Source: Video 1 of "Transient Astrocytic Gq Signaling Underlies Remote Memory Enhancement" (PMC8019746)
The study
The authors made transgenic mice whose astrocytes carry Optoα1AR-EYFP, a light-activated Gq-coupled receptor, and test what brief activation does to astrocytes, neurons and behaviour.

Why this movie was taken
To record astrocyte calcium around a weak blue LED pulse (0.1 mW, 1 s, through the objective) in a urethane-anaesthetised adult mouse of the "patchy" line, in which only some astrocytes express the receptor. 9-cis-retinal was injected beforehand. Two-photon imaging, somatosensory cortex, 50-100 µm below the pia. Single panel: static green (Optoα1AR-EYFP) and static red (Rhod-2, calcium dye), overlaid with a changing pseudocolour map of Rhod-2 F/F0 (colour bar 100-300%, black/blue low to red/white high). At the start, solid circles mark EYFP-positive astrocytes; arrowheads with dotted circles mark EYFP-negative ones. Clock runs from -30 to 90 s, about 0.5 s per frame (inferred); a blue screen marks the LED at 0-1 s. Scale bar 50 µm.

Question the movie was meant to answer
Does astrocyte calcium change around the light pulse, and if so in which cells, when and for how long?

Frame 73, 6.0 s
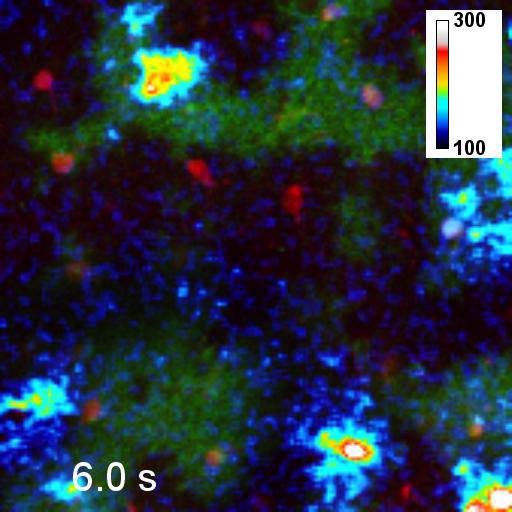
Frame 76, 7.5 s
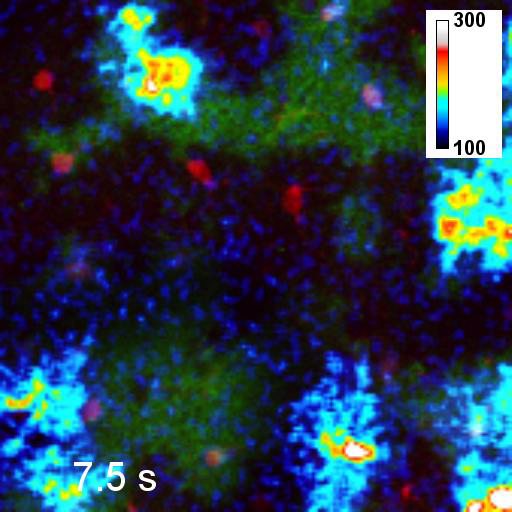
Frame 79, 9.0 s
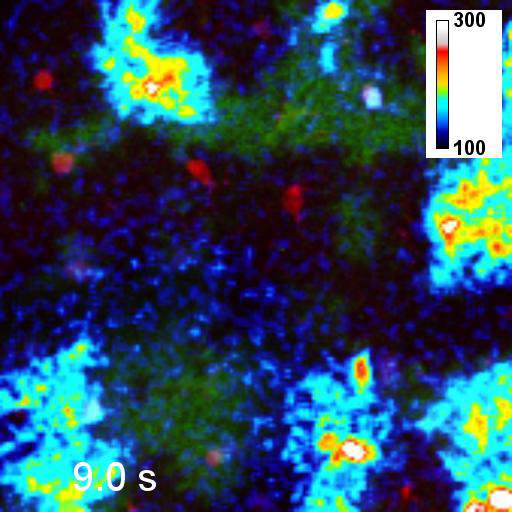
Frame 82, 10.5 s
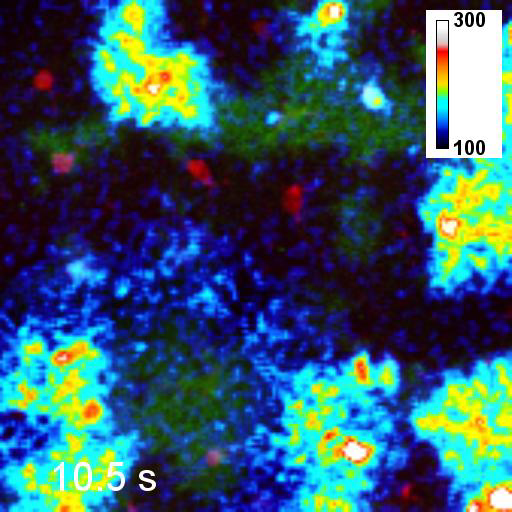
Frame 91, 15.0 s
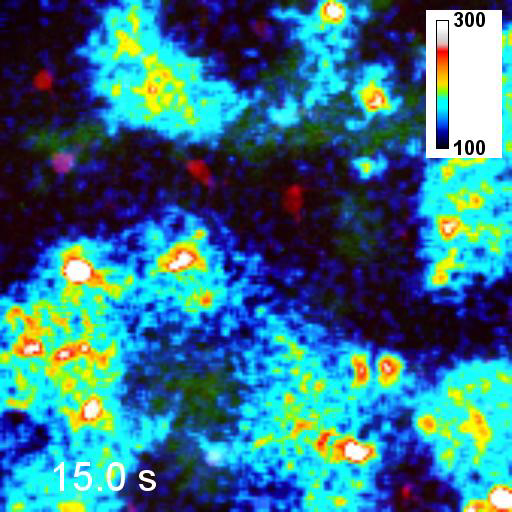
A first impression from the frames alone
Cells that ignite at different times finish together, as if one clock set by the light pulse ends the response. Seen: onsets are spread over about 10 s (right-edge about 5.5-6 s, upper-right about 9-10.5 s, strip and lower-edge somata about 14-15 s). Yet all four are at about 120-126% by 41 s and at baseline by about 43-45 s, so late cells have shorter responses. If each cell ran its own fixed-length response, a late start should mean a late finish. Inference: the end may follow time since the light, for example decay of photoactivated receptor or IP3 in all cells, or a shared extracellular or vascular signal. The first soma above the lower-left territory and three lingering cells do not follow this clock, so there may be two classes of cell. The notes stress staggered starts and unsynchronised clearance, and did not compare the spread of onsets with the spread of ends.

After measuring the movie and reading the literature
Same finish time holds for chosen cells only
Four astrocytes that start their calcium response up to about ten seconds apart after a light flash do fade out within two to three seconds of each other, but only at the foot of the signal. Across 48 active spots found automatically in the movie, finish times vary about two to three times more than start times, so no shared clock is seen.

When a weak blue flash drives a light-activated Gq receptor, astrocytes in this field start their calcium response at different moments. The first reader noticed four cells that start up to ten seconds apart yet seem to finish together, and suggested that time since the light ends every cell's response.

I decoded the pseudocolour to F/F0. In four of four named cells the coincidence is real: they cross 25% above baseline at 38.9-41.3 s after 20% rises at 5.8-15.6 s, whatever the region size and without drift. Their 'baseline' at 43-45 s is the floor of the colour map; the published traces go on to undershoot.

It holds only at the foot. At half-height the same four fall at 28-38 s, the later risers later (slope 0.74). Among 48 active spots found automatically, ends vary more than starts: 3.2 times at base+25% and 1.8 times at half-height, both intervals above 1. No more ends crowd into any three seconds than a smooth spread gives (11 of 48, p 0.20). This meets the reader's refutation test. Picking four from 16 is enough: comparable subsets appear in 77.5% of shuffles.

The strong-light movie agrees in the main: among 68 spots ends vary 2.6 and 1.7 times more than starts, and ringed early cells outlast most late ones (Fig. 1G). The paper reports faster decay in late-starting negative cells. Mean responses also end during three minutes of light, in another preparation.

Some results go the other way. At base+25%, end time is unrelated to onset and late spots have shorter responses (rho -0.42, p 0.003). Six of 16 regions end at 38.9-41.8 s. Five late gap cells in the strong-light movie converge even at half-height (spread 1.4 s against 3.3 s), and hand-placed regions there show no link between half-rise and half-fall (slope 0.01). So responses are not simply fixed-length, and a limit tied to light time in a subset of late cells is not excluded.

Seen: starts, ends and their spreads in one field per light strength. Untested: what sets each cell's length. Peak and length go together (rho 0.70, n=16), but receptor, IP3 and stores were not measured. The nearest paper is the source itself: Fig. 1F shows two of the cells merging while a third lasts ten seconds longer. Wide variation in astrocyte kinetics is known. What remains is a negative result.

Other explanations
1. Shared clock counted from the light, in all cells (decay of active receptor or IP3), about 5%. For: six of 16 ROIs at 38.9-41.8 s; onset-independent foot. Against: ends run from 22 s to beyond 90 s in 48 spots, without significant crowding (p 0.20); ringed early Video 2 cells end at 57-72 s. Fig. S2C shows the mean response ending under 3-min light (other indicator, line and light strength), so loss of light need not be what ends it.

2. Clock in a subset only, about 8%. For: the four named cells, and five Video 2 gap cells with half-level off SD 1.4 s against on SD 3.3 s. Against: chosen after the fact; one field each.

3. Shared extracellular or vascular end signal, about 3%. Against: no common step, adjacent cells finish at very different times, and arterioles did not respond to the LED under urethane in a follow-up paper. Purinergic signalling starts negative-cell responses (S9), but that figure shows onset, not end.

4. Two classes of cell, clocked and lingering, about 3%. For: a tail of four lingering ROIs. Against: ends look graded; EYFP level does not predict end (rho -0.23, p 0.40, n=16).

5. Display or drift artefact as main cause, about 3%. For: the 100% floor hides undershoot. Against: crossings lie above the floor, drift is at most 0.1 px, and Fig. 1F agrees for two of the cells.

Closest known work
PMC8019746 (source, opened) is the nearest. Same cells plotted in Fig. 1F; late-starting strong-light negative cells decay faster. It compares group means by EYFP status and makes no claim of coincident ends. What is left beyond it is only a negative result: ends are more spread than onsets in these two fields.

PMC3201978 (opened, passages). Wide cell-to-cell variation in astrocyte latency, rise time, peak and area, not correlated with agonist type or concentration. Cultured cells; end time was not among the high-throughput parameters.

PMC10487464 (opened, passages). Opto-Gq astrocyte mice; vessels do not respond to the LED under urethane. No cell-by-cell end times in the passages read.

PMC12440239 (opened, passages). Rise and fall latencies in ChR2 astrocytes in slices; a channel, not a Gq receptor; no common end in the passages read.

PMC4169180, PMC8431749 (search hits only, not opened). Optogenetic actuators in astrocytes.

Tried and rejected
Hand-picking of ROIs as the reason for my result: automatic detection in both movies gives the same direction (48 and 68 spots).
Drift: at most 0.1 px. ROI size: unchanged for 4-14 px.
Shared step in time: not found.
EYFP level as predictor in Video 1: none (rho -0.26 for onset, -0.23 for end, n=16). In Video 2 blocks EYFP predicts earlier half-rise (-0.74) and half-fall (-0.72).
Decoding controls: ringed-negative cells read at most 108%; ringed-cell traces match Fig. 1F in order and shape with lower peaks.
Grid blocks and automatic spots are not independent cells, so their p values are guides only.
A five-cell shuffle test for Video 2 was coded, but its output was cut off, so none is claimed.
Six literature searches found no common end time.

